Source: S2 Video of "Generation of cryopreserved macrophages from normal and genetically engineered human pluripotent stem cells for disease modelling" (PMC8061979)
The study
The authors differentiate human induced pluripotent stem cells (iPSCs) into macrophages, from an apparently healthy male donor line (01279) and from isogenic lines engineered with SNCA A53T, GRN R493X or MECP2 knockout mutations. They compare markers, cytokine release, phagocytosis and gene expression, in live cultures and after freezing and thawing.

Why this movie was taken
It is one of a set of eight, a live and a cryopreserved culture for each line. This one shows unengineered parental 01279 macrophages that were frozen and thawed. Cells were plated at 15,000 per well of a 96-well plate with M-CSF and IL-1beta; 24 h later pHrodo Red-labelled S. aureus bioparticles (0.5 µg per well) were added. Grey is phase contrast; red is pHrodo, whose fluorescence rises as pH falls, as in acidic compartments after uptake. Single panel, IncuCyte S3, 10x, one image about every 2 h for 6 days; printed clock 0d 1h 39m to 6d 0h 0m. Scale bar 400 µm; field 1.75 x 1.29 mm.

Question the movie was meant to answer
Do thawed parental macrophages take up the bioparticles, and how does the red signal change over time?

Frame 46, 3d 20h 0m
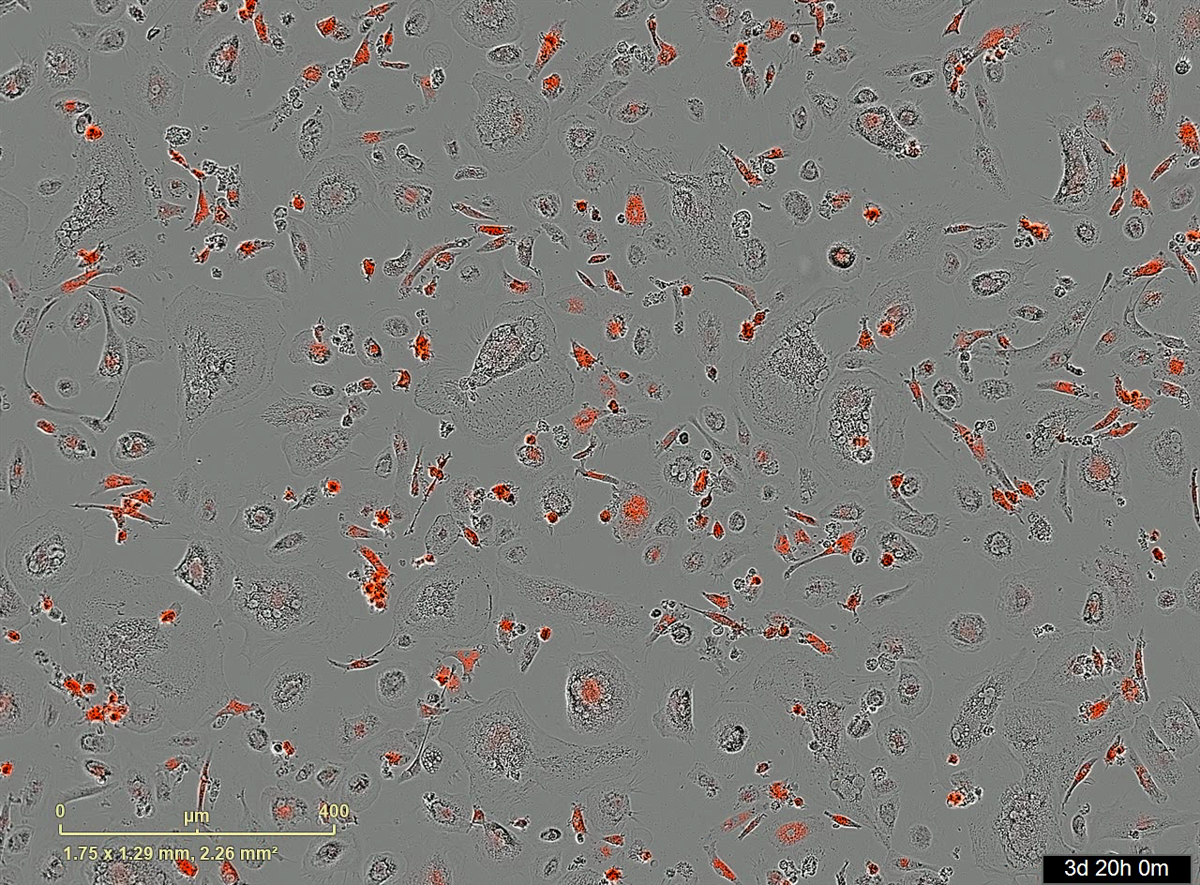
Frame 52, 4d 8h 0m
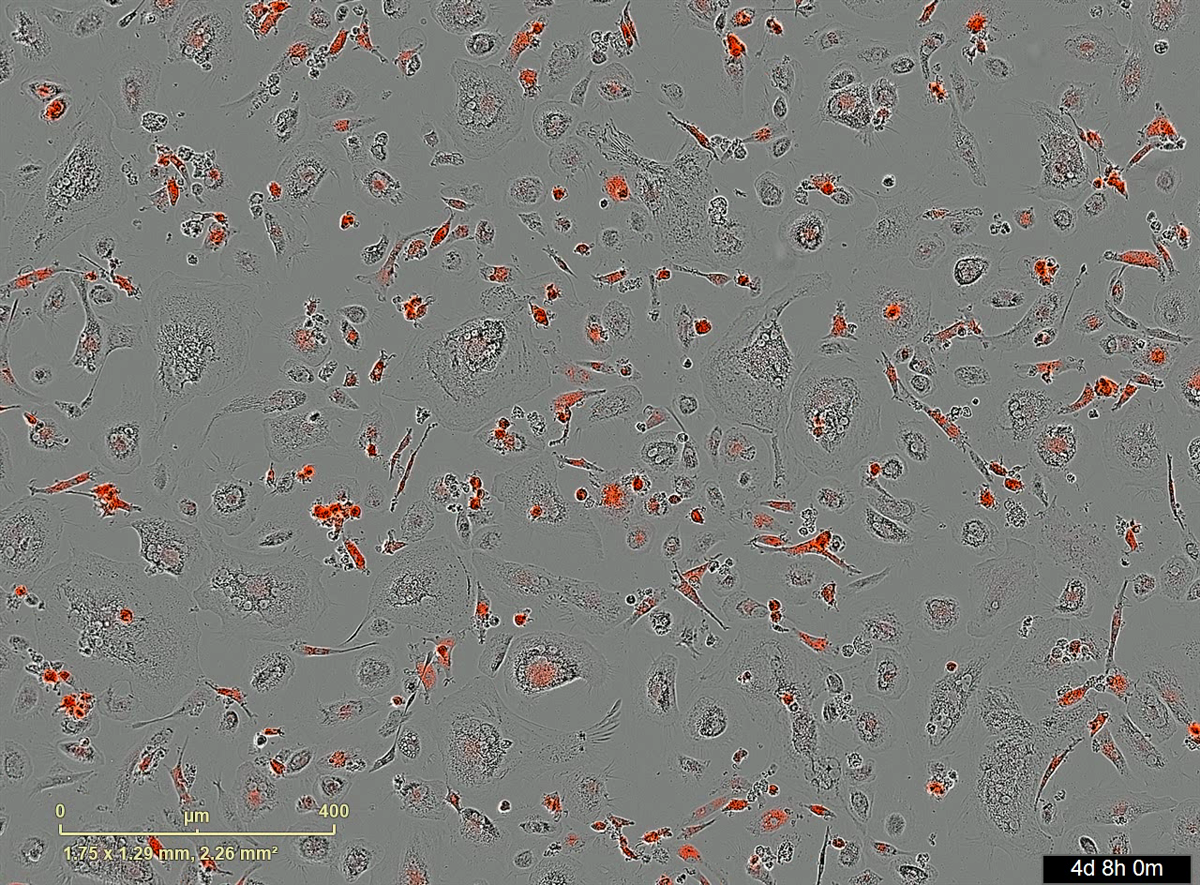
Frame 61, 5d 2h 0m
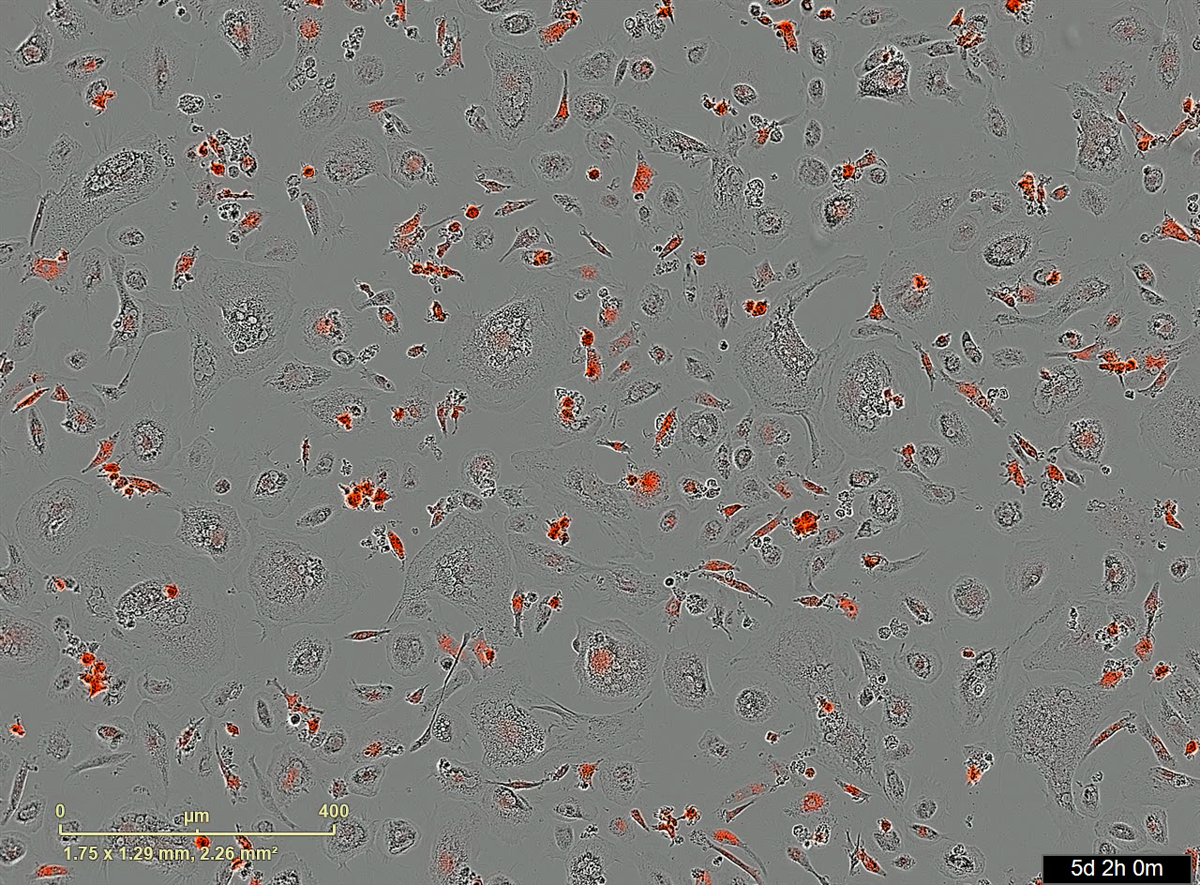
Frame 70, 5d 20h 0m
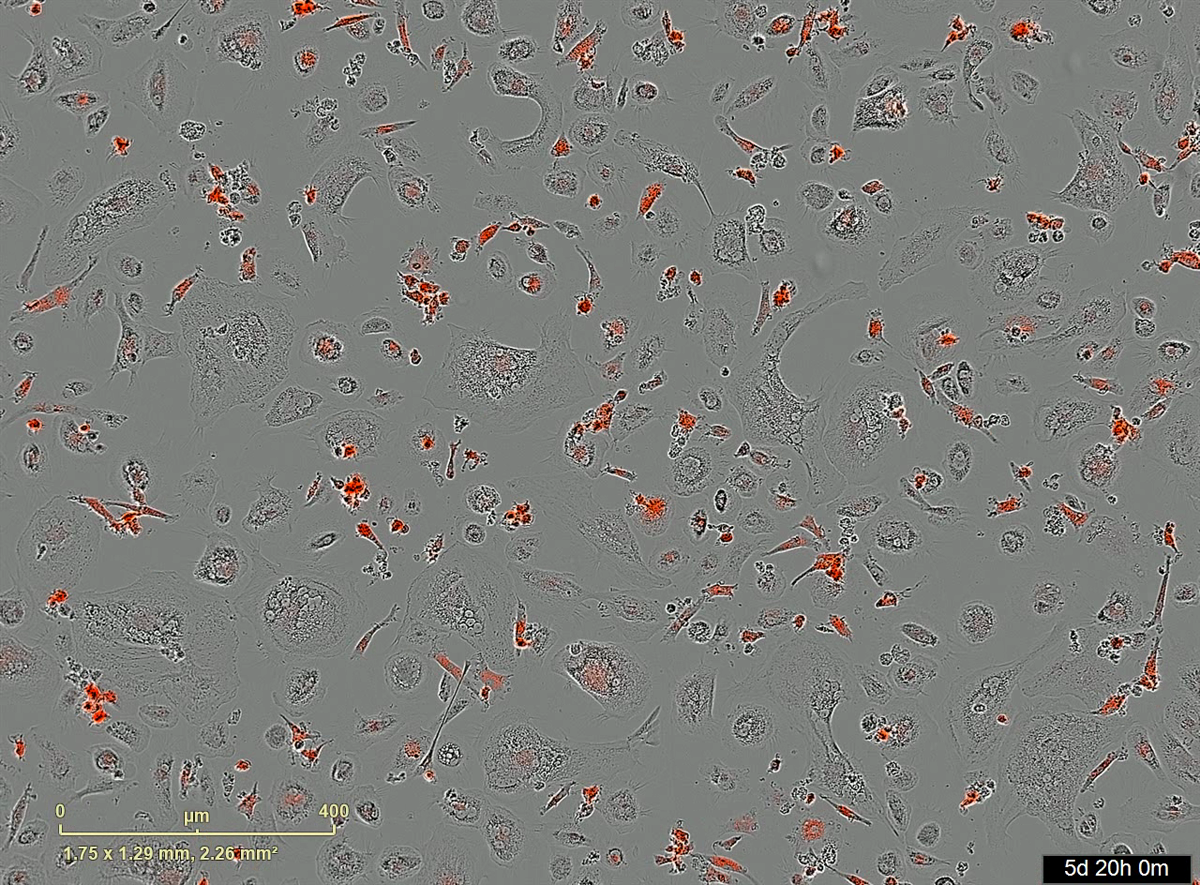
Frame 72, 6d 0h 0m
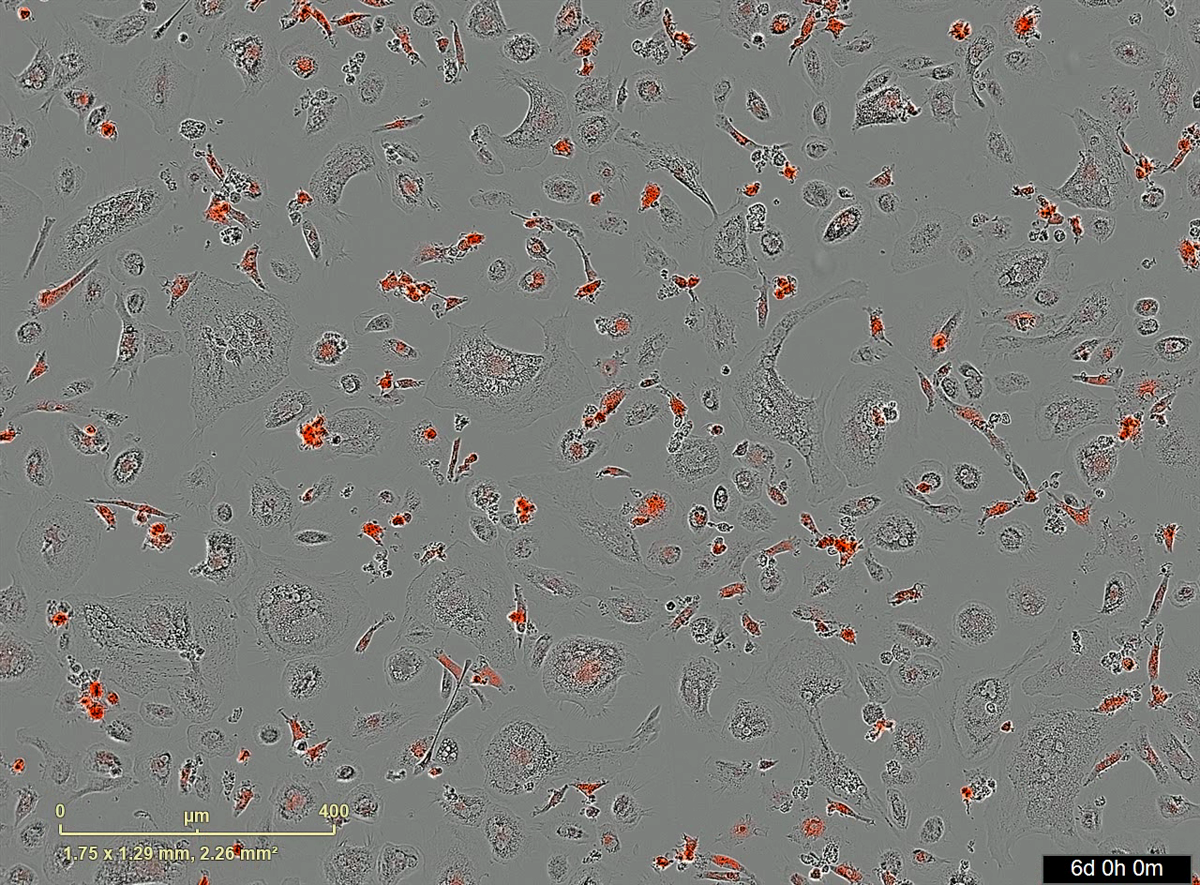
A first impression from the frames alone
A second granule-rich body appears beside a giant cell, stays about 20 h, then joins its central mass: candidate fusion, or splitting and rejoining. Seen: around 4d 14h the giant has one vacuole-rich centre drawn downward. By 4d 18h to 4d 22h a smaller granular zone lies at the lower-left of its sheet. It stays distinct through 5d 2h to 5d 10h, lies against the main mass at 5d 14h, and is no longer separate at 5d 18h, when the sheet looks broader. Known: M-CSF-cultured macrophages can fuse into multinucleated giants under suitable stimuli. Inference: this could be fusion of a weakly loaded broad cell with the giant, or the giant may have split its own organelle zone and regathered it. The notes follow contacts of small loaded cells and found no fusion. Here the partner is broad and unlabelled, which would fit fusion between spread cells. Phase contrast alone does not show the membranes.

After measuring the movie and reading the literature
One giant macrophage temporarily sets nuclei aside
In one giant macrophage, the second body did not arrive from outside: a group of about five apparent nuclei already at one end of the cell stood apart from the vacuole-filled centre for nearly a day, inside a nearly unchanged outline, and then lost its border as granules spread through the cell.

This is one event in one cell. Two tests that would decide it, a nuclear dye and a membrane dye, cannot be run on this movie, and the event did not repeat in 9 other giants of the same field sampled at ten time points.

The giant is present from early in the movie: a vacuole-rich mass in a broad thin sheet, with a tail to the lower left. The first reader saw a smaller granular body beside the mass that persisted and vanished, and asked whether another cell had fused.

The body is real. It is distinct from about 4d 16h-18h to 5d 14h-16h, 22-24 h. A texture-barrier ratio falls from about 1.0 to 0.32 at 5d 2h and returns to 0.80 at 5d 14h, with a second dip to 0.53 at 5d 18h while the body fades.

Its origin argues against fusion. From about 3d 16h, four to six discs with dark dots, which look like nuclei, sit at the lower-left pole of the giant's own mass. At 4d 16h-18h the mass and this cluster part. No broad cell enters; one loaded neighbour touches the tip earlier and leaves. The hand-traced area stays at 25-26 thousand square micrometres, so the reported broadening is not supported, although a very small addition would be missed.

The ending is more a dispersal than a joining. At 5d 14h-20h granules spread through the sheet and the body loses its border. Texture rises in this cell but not in the field or a neighbouring giant, so focus is not the cause.

The best reading is internal rearrangement of one apparently multinucleated cell. Continuity of its cytoplasm is inferred. At 4d 18h-22h the outline is notched and the body has a bright border. That border is brighter than plain sheet in 4 of 5 frames but no brighter than the border of the vacuole mass inside the same sheet, so it neither proves nor excludes a membrane. An aborted fission therefore remains open.

Of two giants followed in other movies, one (S4) kept red particle zones apart and later gathered them, and one (S8) did not. Neither showed a separated nuclear cluster, so S4 is a loose relative, not a repeat.

The paper plots total red signal and does not mention giant cells. Jansen and colleagues already showed osteoclast compartments, each with nuclei, moving apart and back, sometimes after true fission. What is left is a single unlabelled case in another cell type: a note, not a claim.

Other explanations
1) Fusion with a broad unlabelled cell from outside: about 4%. For: a distinct body vanishes. Against: it emerges from inside, no arrival, no area gain.
2) Shallow, aborted or complete fission followed by re-fusion, as described in osteoclasts: about 15%. For: notches and bright border at f57-59, several discs in the body, border test not excluding a membrane. Against: no gap or thin bridge; notches smooth from f60.
3) Second multinucleated cell lying over or under the giant: about 5%. For: phase contrast cannot resolve layers. Against: no second outline at f37-55; discs adjoin the giant's granules.
4) Focus, drift or splicing artefact: about 1%. Against: registration, 2-h continuity, stable field texture.

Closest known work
PMC3349023 (Jansen 2012; passages opened), nearest: live osteoclasts form compartments each holding some nuclei, which move apart or back together, may split, and may fuse again. Same: nucleus-bearing zones that part and return. Differs: mouse and rabbit osteoclasts, RANKL in the mouse cultures, thin bridges and true fission. Left as new: only the setting, one iPSC-macrophage giant with no added RANKL, broad sheet, no visible fission, and granule dispersal at the end.
PMC7938889 (osteomorphs; passages opened): osteoclasts split and daughters re-fuse in mice; here no detached daughter.
PMC7554939 (review; word-searched only): only a reference to Jansen matched.
PMC9986822, PMC9035892, PMC11600601 (search openings only, not opened): macrophage multinucleation and fusion.

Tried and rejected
Threshold counting of granular components separated the zones only at f61-62 at the higher threshold, because the sheet is textured; replaced by the barrier ratio. Red-zone counting in S4 includes neighbouring cells (3-9 early, mostly 4-6 until f33, then 1-3, 1 from f52, and 2 again at f70-73), so S4 rests on visual reading. Focus change at f67 tested and rejected. Border-ridge test for a membrane was inconclusive. Survey of 9 other giants found no repeat. Searches for nuclear redistribution in giant macrophages gave no closer match.

